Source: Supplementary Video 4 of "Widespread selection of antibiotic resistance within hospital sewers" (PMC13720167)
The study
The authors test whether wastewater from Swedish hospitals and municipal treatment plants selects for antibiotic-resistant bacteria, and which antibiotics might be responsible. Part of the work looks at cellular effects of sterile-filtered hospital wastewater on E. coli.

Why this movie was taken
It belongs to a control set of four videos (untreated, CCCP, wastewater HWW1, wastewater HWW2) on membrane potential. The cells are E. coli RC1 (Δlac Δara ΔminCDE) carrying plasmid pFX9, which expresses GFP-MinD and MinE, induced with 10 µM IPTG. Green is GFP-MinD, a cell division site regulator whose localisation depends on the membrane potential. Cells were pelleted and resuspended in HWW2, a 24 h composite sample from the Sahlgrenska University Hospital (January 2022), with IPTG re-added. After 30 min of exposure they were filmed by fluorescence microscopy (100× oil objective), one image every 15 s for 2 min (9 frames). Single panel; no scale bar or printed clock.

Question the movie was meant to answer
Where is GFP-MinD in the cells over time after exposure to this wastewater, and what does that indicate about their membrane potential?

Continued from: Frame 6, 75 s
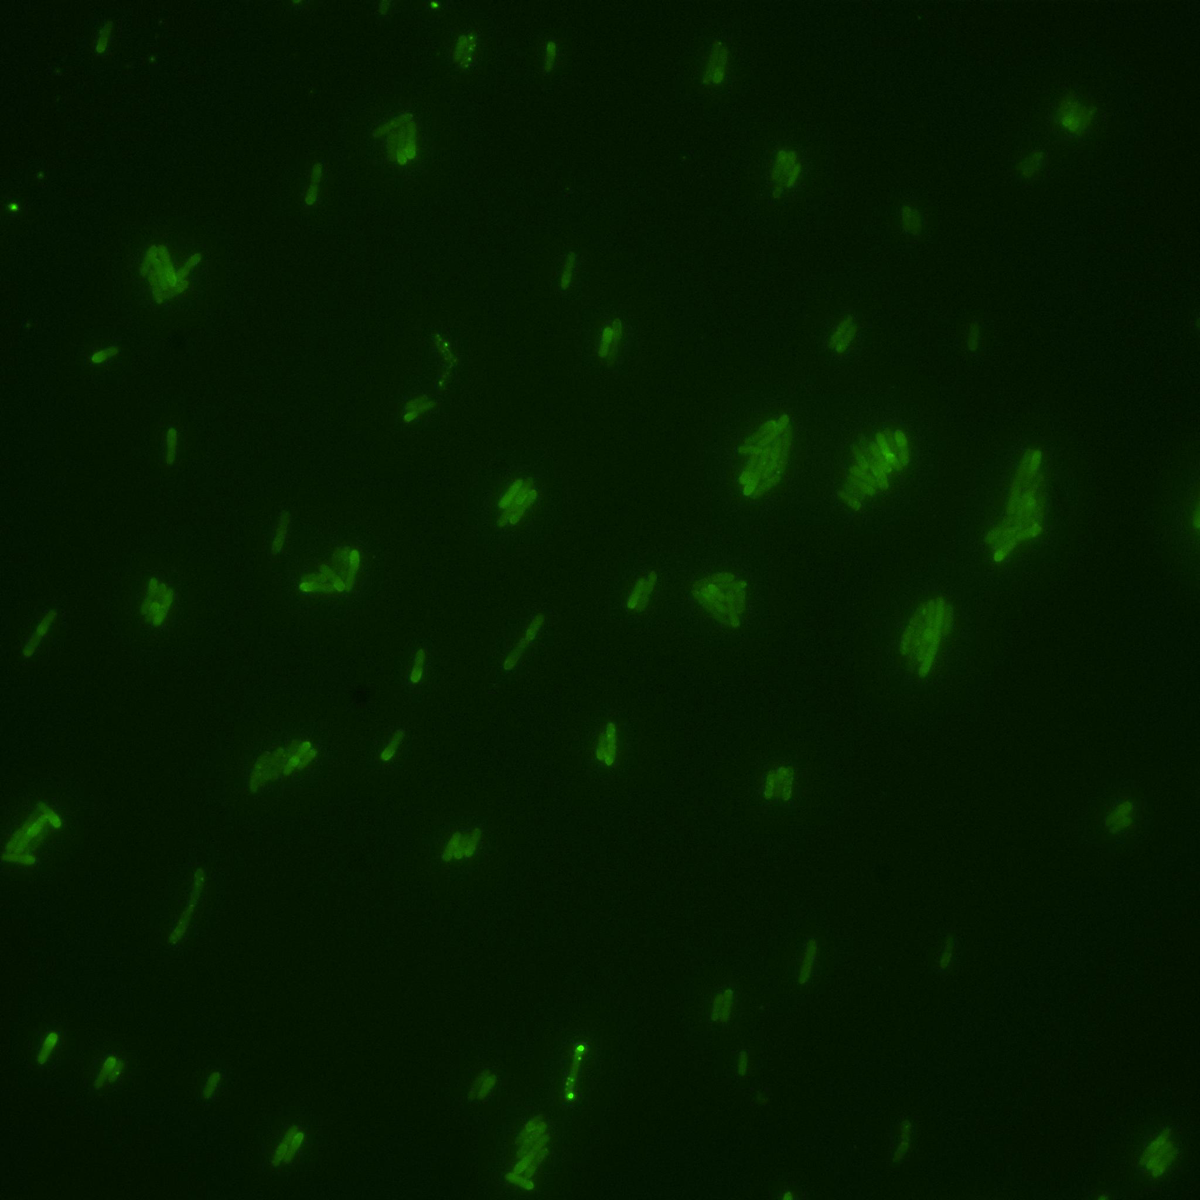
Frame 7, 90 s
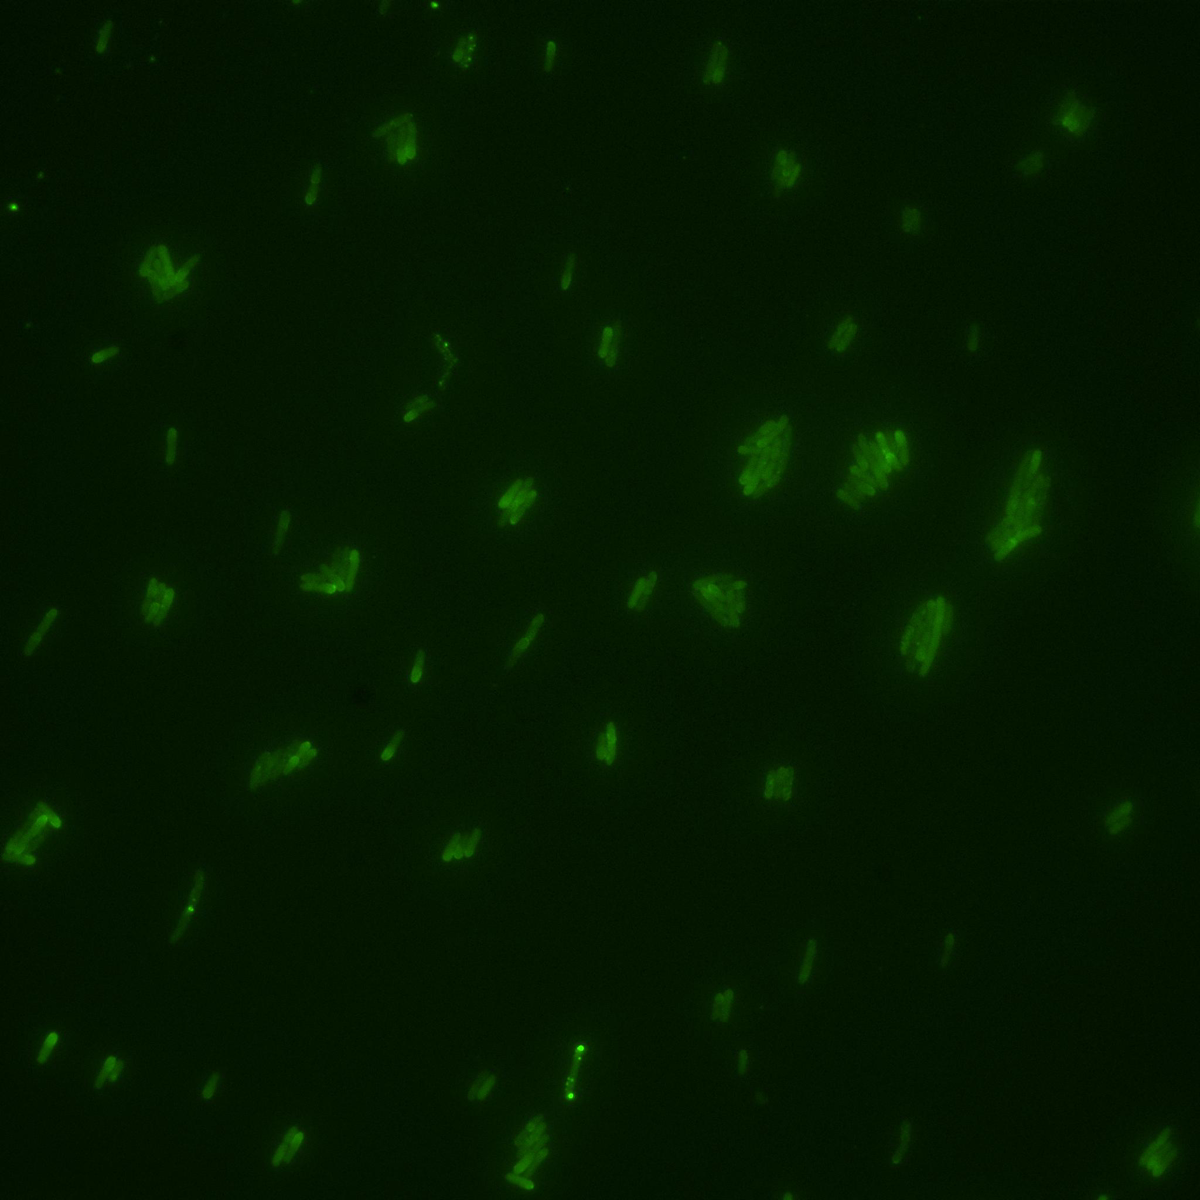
The Min oscillator is still turning over at 90 s, and the two halves of the constricted pair near the centre continue on separate schedules. The lower half has moved MinD from its outer pole to the septum, while the upper half, which had filled near the septum at 75 s, has spread it back outward. Slightly different periods in the two halves could produce this drift. The long rod at the left edge has swapped as well: the half that was bright beside the septum is now bright at its outer end, and the other half has gathered MinD on its septal side.

At the lower end of the large right-hand colony, the bright ends have faded and the central patch has returned, supporting a predivisional cell that alternates between midcell and both poles, though not on a strictly regular beat. At least four isolated rods, several of them dim, have also reversed poles. The other long rod regains its compact midcell spot as its lower half dims.

These cells evidently retain ATP turnover and a membrane competent to bind MinD. Other rods keep the same bright pole. The very bright rod's puncta stay fixed.

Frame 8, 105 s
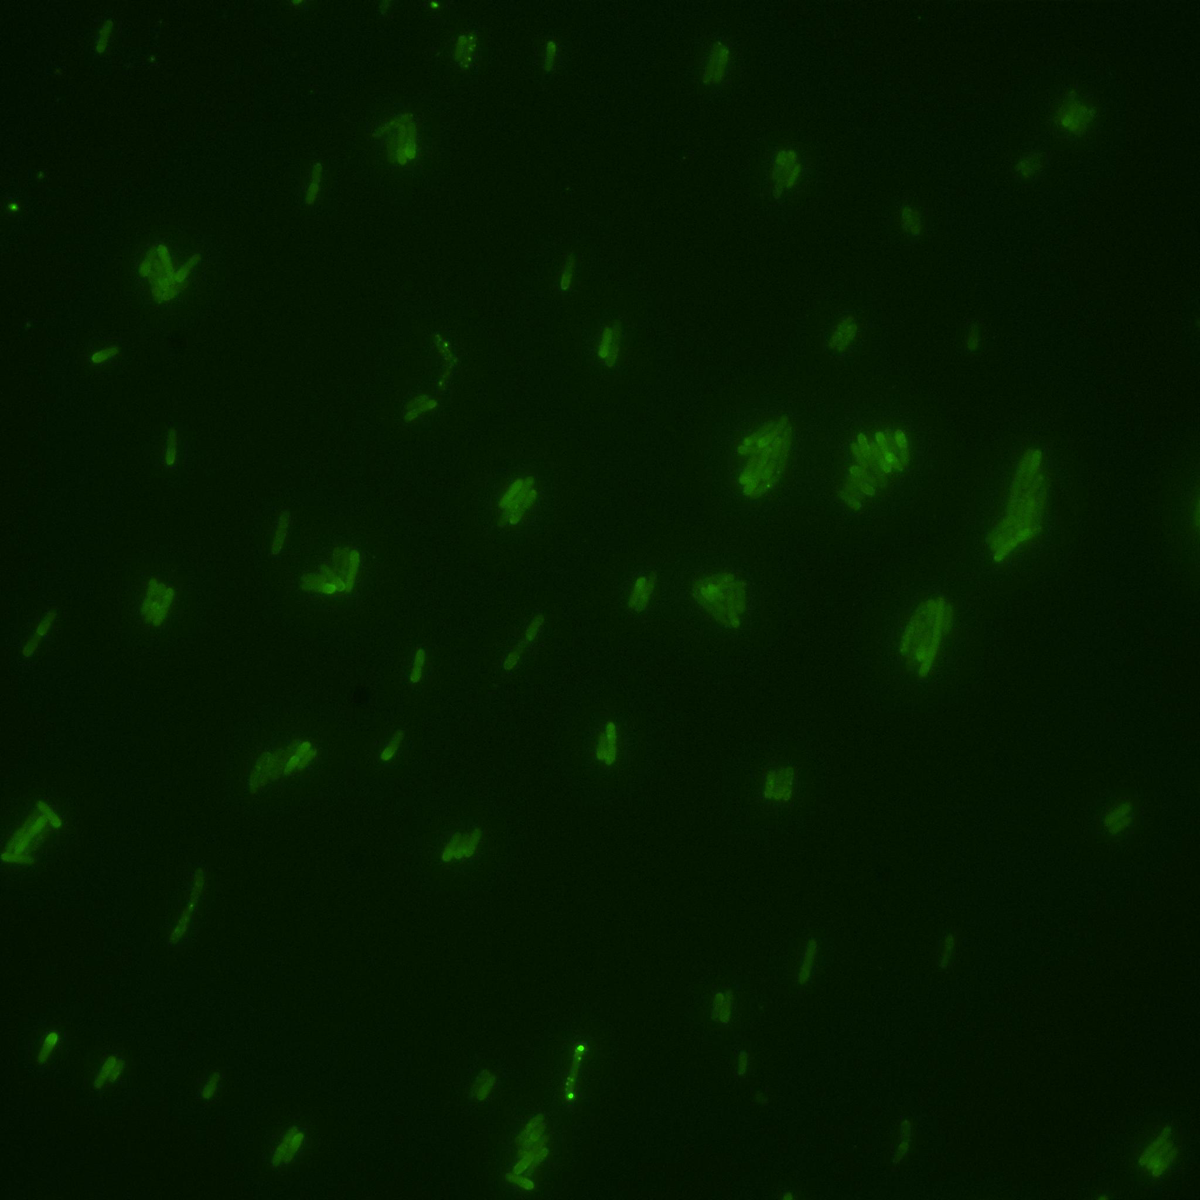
The Min oscillator is still cycling at 105 s, and the two halves of the constricted pair near the centre are now in opposite phase. The lower half has sent MinD from the septum back to its outer pole, while the upper half has gathered it on the septal side. The long rod at the left edge has swapped again to the same arrangement, with MinD beside the septum in one half and toward the outer end in the other. Both probably have a septum far enough along to limit mixing.

Two isolated rods on the left, one cell below the speckled cell and one in the small pair right of the centre have reversed poles or begun to. At the lower end of the large right-hand colony, MinD has left the central patch for the lower end, but on the other side it lies short of the tip, so this cell is not following a simple two-pole alternation or a neighbour overlaps it. The other long rod's midcell spot has largely dispersed into its two halves.

Such cells are not in a CCCP-like collapse, though partial depolarisation remains possible. Several single rods keep one bright pole, and the very bright rod's puncta stay fixed.

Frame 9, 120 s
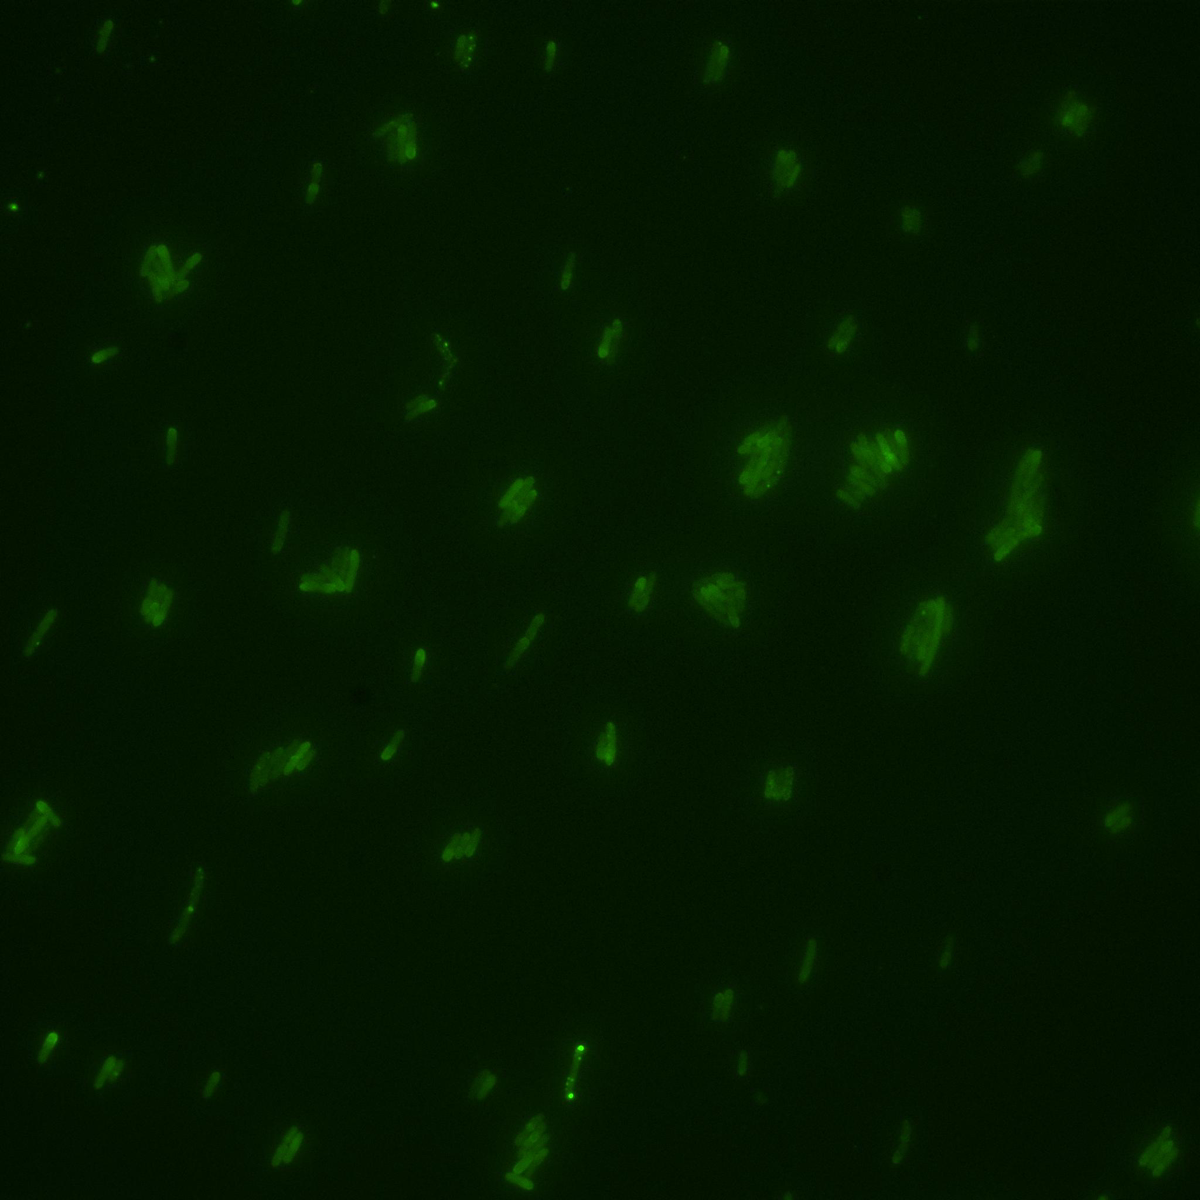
The Min oscillator is still running in the last frame, about two minutes into filming. In the constricted pair near the centre, both halves have swapped again: the lower half has moved MinD from its outer pole to the septum, and the upper half has spread it from the septal side outward. The halves thus still alternate in opposite phase, supporting separate oscillators. At least three isolated rods, including one at mid-left, have reversed poles, and the protruding cell of the upper-left colony has filled its outer tip. The long rod's compact midcell spot has re-formed at its old site.

At the lower end of the large right-hand colony, MinD now fills both ends and the central zone is empty.

Across the movie, many cells retain ATP turnover and membrane that binds MinD, arguing against a CCCP-like collapse after 30 min in HWW2. A few rods hold one bright pole for a minute or more, but rods in the untreated control do so too, so this is not by itself a sign of depolarisation; in other work, short cells with GFP-MinD keep it at one pole and switch irregularly (PMC4446092). The very bright rod's fixed puncta suggest damage in that cell, of unknown cause.

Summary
MinD and MinE form an ATP-driven oscillator. In other work, MinD-ATP binds the inner membrane, helped by the membrane potential; MinE triggers hydrolysis and release, and MinD rebinds elsewhere. After 30 min in HWW2, many of these ΔminCDE cells still run this cycle on plasmid-encoded proteins. GFP-MinD marks one pole in many rods at 0 s. The first reversal of an isolated rod is visible at 15 s, several more at 30 s, and they continue to 120 s. A constricted central pair moves MinD between septum and outer poles in mirror image from 15 to 45 s, about every 30 s; its halves drift at 60 s, are out of step by 75 s and in opposite phase at 105–120 s. A constricted long rod at the left edge has its halves in opposite phase at 0–30 s and again from 75 to 105 s. Some rods hold one bright pole for a minute or more, and many packed cells cannot be resolved. Between 0 and 15 s one very bright rod lost most diffuse signal and kept fixed puncta, and another bright rod lost about half its signal. General dimming is probably bleaching.

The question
GFP-MinD is mostly polar or septal and keeps moving between these sites; some cells look even, and a few hold fixed puncta. Of 16 measurable isolated rods, 14 shifted their brighter end at least once. The companion movies give nearly the same share untreated (38 of 45) and in HWW1 (16 of 18), but none with CCCP (0 of 42), where GFP-MinD stays even or speckled without polar caps. HWW2 therefore does not reproduce the CCCP state: many cells retain ATP turnover and membrane that MinD can bind, which argues against a collapse of potential. Persistent poles are not evidence of depolarisation, since about a third of rods, untreated or in HWW2, hold one pole for five or more frames. MinD remains an indirect reporter, 15 s sampling can hide fast cycles or make moving caps look static, each condition is one movie, and mild depolarisation is not excluded.

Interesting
First, the central pair's halves lose synchrony at 60–75 s, and the left-edge rod's are often in opposite phase. Other work finds a symmetric oscillation near septum closure, then separate patterns in the daughters (PMC4446092). Septum closure may be limiting MinD exchange; I am moderately sure, since changing oscillation modes could also explain it. Imaging every 1–2 s with a membrane dye, and bleaching one half, would test exchange.

Second, one long rod repeatedly forms a compact midcell spot at the same site, strongest at 15 and 90 s, weaker at 45 and 120 s and absent at 30, 60 and 75 s. When it is strongest, one half of the cell dims, so MinD probably gathers there from that half. This could be a narrow constriction or a transient cluster. The recurrence is fairly certain, the cause is not. Membrane staining, tagged FtsZ and a membrane-binding MinD mutant could separate these.

Third, two bright rods abruptly lose diffuse signal, and only one keeps puncta. High GFP-MinD expression, illumination or wastewater may have contributed to envelope failure; leakage is likely, but these are two cells. Speckled cells with fixed puncta also occur in the untreated movie, so puncta alone do not point to wastewater. Propidium iodide, lower light doses and an IPTG series would distinguish these causes.

